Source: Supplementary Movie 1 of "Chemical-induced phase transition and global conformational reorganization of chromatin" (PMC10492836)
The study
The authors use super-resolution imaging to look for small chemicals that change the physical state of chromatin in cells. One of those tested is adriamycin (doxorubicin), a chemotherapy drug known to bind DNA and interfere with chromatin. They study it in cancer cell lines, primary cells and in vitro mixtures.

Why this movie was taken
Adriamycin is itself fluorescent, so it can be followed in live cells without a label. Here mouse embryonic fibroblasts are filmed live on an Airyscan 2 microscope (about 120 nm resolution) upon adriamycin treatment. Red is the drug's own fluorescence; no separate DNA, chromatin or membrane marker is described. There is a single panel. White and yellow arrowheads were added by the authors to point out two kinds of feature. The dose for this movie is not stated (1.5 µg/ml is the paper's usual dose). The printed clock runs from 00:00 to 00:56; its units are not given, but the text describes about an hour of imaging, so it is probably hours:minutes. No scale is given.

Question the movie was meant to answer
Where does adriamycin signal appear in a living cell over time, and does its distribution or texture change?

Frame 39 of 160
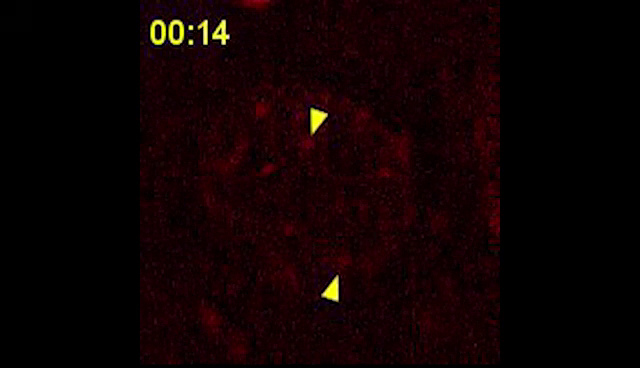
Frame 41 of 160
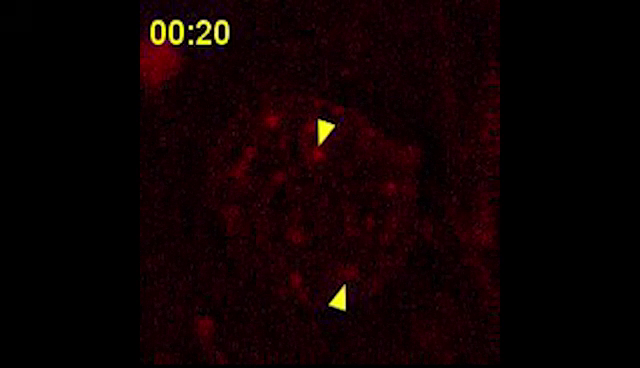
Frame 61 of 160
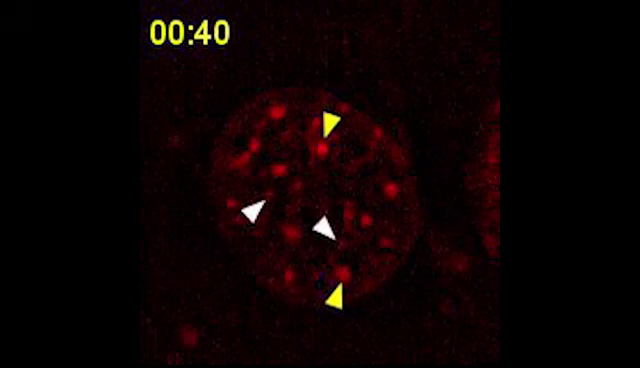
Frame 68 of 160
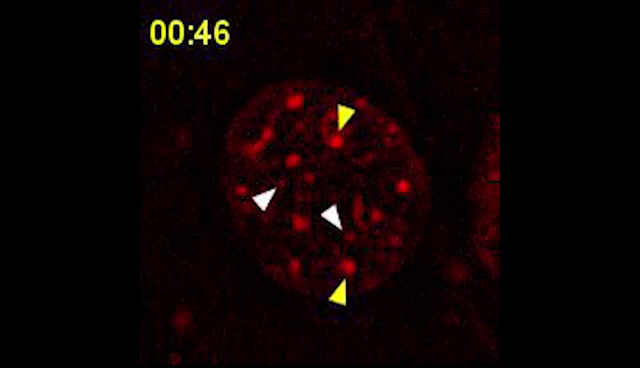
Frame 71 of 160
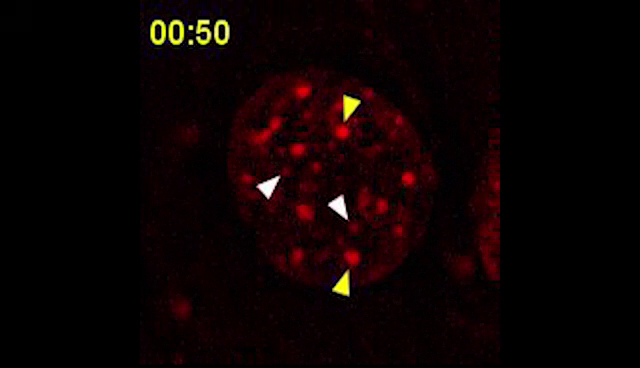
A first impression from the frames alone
Bright foci may partly map weaker quenching rather than more bound drug. Seen: foci and haze emerge together by 00:10, and foci then dominate. Established: intercalation quenches adriamycin, the drug favours GC-containing sites, and mouse chromocenters are AT-rich. Inference: if these foci are chromocenters, their strong signal runs against simple sequence preference. Drug there may be less quenched, excluded from intercalation or stacked in another form, so the visible texture could report DNA sequence or binding mode rather than chromatin condensation. Dense DNA simply offering more sites remains a rival.

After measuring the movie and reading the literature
Bright drug spots: more drug or brighter drug?
In two filmed mouse cells, adriamycin lights up largely the same nuclear spots, about 3 to 6 times brighter on average than the chromatin between them, from the first detectable minutes, but one brightness channel cannot tell whether the spots hold more drug or drug that glows more efficiently.

The decisive test, drug lifetime or yield in foci against haze, cannot be run on this movie: it has one intensity channel and no DNA label. What follows is what can be seen, and what it leaves open.

Adriamycin is its own dye, and DNA changes how brightly it glows. In 2 of 2 fibroblasts, foci chosen in the last frame and traced back with rotation and shift already stand out as a group at 00:10 (AUC 0.89 and 0.90); a mirrored template and pre-uptake frames match much less well. Foci and haze therefore appear together. That foci only later dominate is misleading: the mean foci/haze ratio goes from 4.2 to 5.6 in cell 1 and from 4.0 to 3.9 in cell 2, nearly in proportion to haze. Contrast does rise about 20% after 00:14 in both, and at least one focus in cell 2 is late, so some remodelling is not excluded. Two fibroblasts in Movie 2 give ratios near 4.6 and 3.8. Display scaling is unknown.

The simplest reading is that drug fills dense and sparse chromatin roughly in proportion. In human U2OS cells drug foci land on late-replicating puncta present before the drug, and on H3K9me3 and HP1a. That the mouse foci are chromocenters is inference; the authors say only that they could be heterochromatin. Evidence also points the other way: at 0.5 h in U2OS drug is dotted while DAPI is homogeneous, in HCT116 drug forms a ring where DNA has puncta, and large puncta in Fig. 2a are marked only from 30 min.

A near-constant ratio fits a fixed difference in sites or in brightness equally well. Doxorubicin prefers GC-rich DNA, making AT-rich mouse satellite a poor target. Drug lifetime in HeLa nuclei is 1.68 ns after a chromatin condenser and 1.14 ns after a decondenser, a 1.5-fold span in the predicted direction but below the 3 to 6 fold contrast; static quenching is not captured. Human cells also form drug foci, so mouse satellite is not required. Drug with H1 is bright without added DNA, so a protein-bound form is open.

I conclude: observation partly confirmed, interpretation untestable here, denser sites likelier (about 0.55), substantial yield effect about 0.2. The nearest opened paper, PMC3445590, already shows chromatin-dependent doxorubicin fluorescence; only its application to mouse foci would be new. I did not open every supplementary figure. Decisive test: lifetime in foci and haze in MEFs with a satellite label, calibrated on AT-rich and GC-rich nucleosomes and H1.

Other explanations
1. Foci are mainly less-quenched drug because of AT-rich satellite sequence (first reader). About 0.12 as main cause, about 0.4 as a contributor. For: doxorubicin prefers GC-rich DNA; AT-rich mouse satellite is established knowledge; condensates are smaller and more homogeneous in U2OS than in MEFs, which also fits chromocenter size. Against: human U2OS and HCT116, without large mouse-type chromocenters, also form drug foci (Figs 2c, 3).
2. Drug in a non-intercalated, protein-bound form, e.g. with H1. About 0.15. For: drug plus H1-CFP makes bright red aggregates without added DNA while drug alone is dark (Fig. 7e); drug texture without matching DAPI texture in U2OS at 0.5 h. Against: concentration and brightness are confounded there; H1 looks fairly uniform in U2OS at 0.5-1 h (Fig. 7h).
3. Drug-driven condensation builds the foci (authors' wording). About 0.15. For: contrast rises about 20% after 00:14, at least one late focus in cell 2, large puncta from 30 min in Fig. 2a, and HP1a rather diffuse without drug (Fig. 3d). Against: most of the pattern is in place at 00:10 in 2 of 2 cells.
4. Display or Airyscan processing sets the contrast. It surely affects the exact ratio and could produce part of the 20% rise, but does not explain a stable pattern that fails the mirrored control; Movie 2 agrees, and Methods put MEF FRAP on a different microscope.

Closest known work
Nearest opened: PMC3445590, FLIM of doxorubicin in live HeLa nuclei. Same: its fluorescence depends on DNA and chromatin state, with longer lifetime after a condenser and shorter after a decondenser. Differs: nuclear averages, human cells, no foci against haze, no sequence test. What is left as new is only the question for mouse foci, plus the measured foci/haze proportionality in 2 cells.
PMC7312087 (opened in passages): doxorubicin prefers GC-rich naked DNA. No imaging of foci.
PMC10492836 (source, opened): drug foci at heterochromatin read as accumulation.
Not opened: PMC8597086, PMC3645747.
Lead from memory, untested: 1970s fluorescent chromosome banding with daunomycin and adriamycin, ascribed to stronger quenching on GC-rich DNA; one search did not return it.

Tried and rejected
Translation-only registration failed for cell 1, which rotates about 0.2 rad; it gave a false sudden contrast rise from 00:36 to 00:46 that vanished once rotation was fitted, and for cell 2 it missed the 00:10 pattern (AUC 0.45) because that frame was not registered. Percentile ratios from per-frame Otsu masks gave cell 1 3.6 to 4.1 and cell 2 3.5 to 3.2 from 00:24 to 00:56, so cell 2 fell slightly; masks leaked into background early. The bright blob outside cell 2's nucleus (smoothed peak 217 v 250 in the nucleus) is not evidence for DNA-free bright drug, since its identity is unknown. Movie 5 was not quantified. FRAP cannot separate amount from yield.

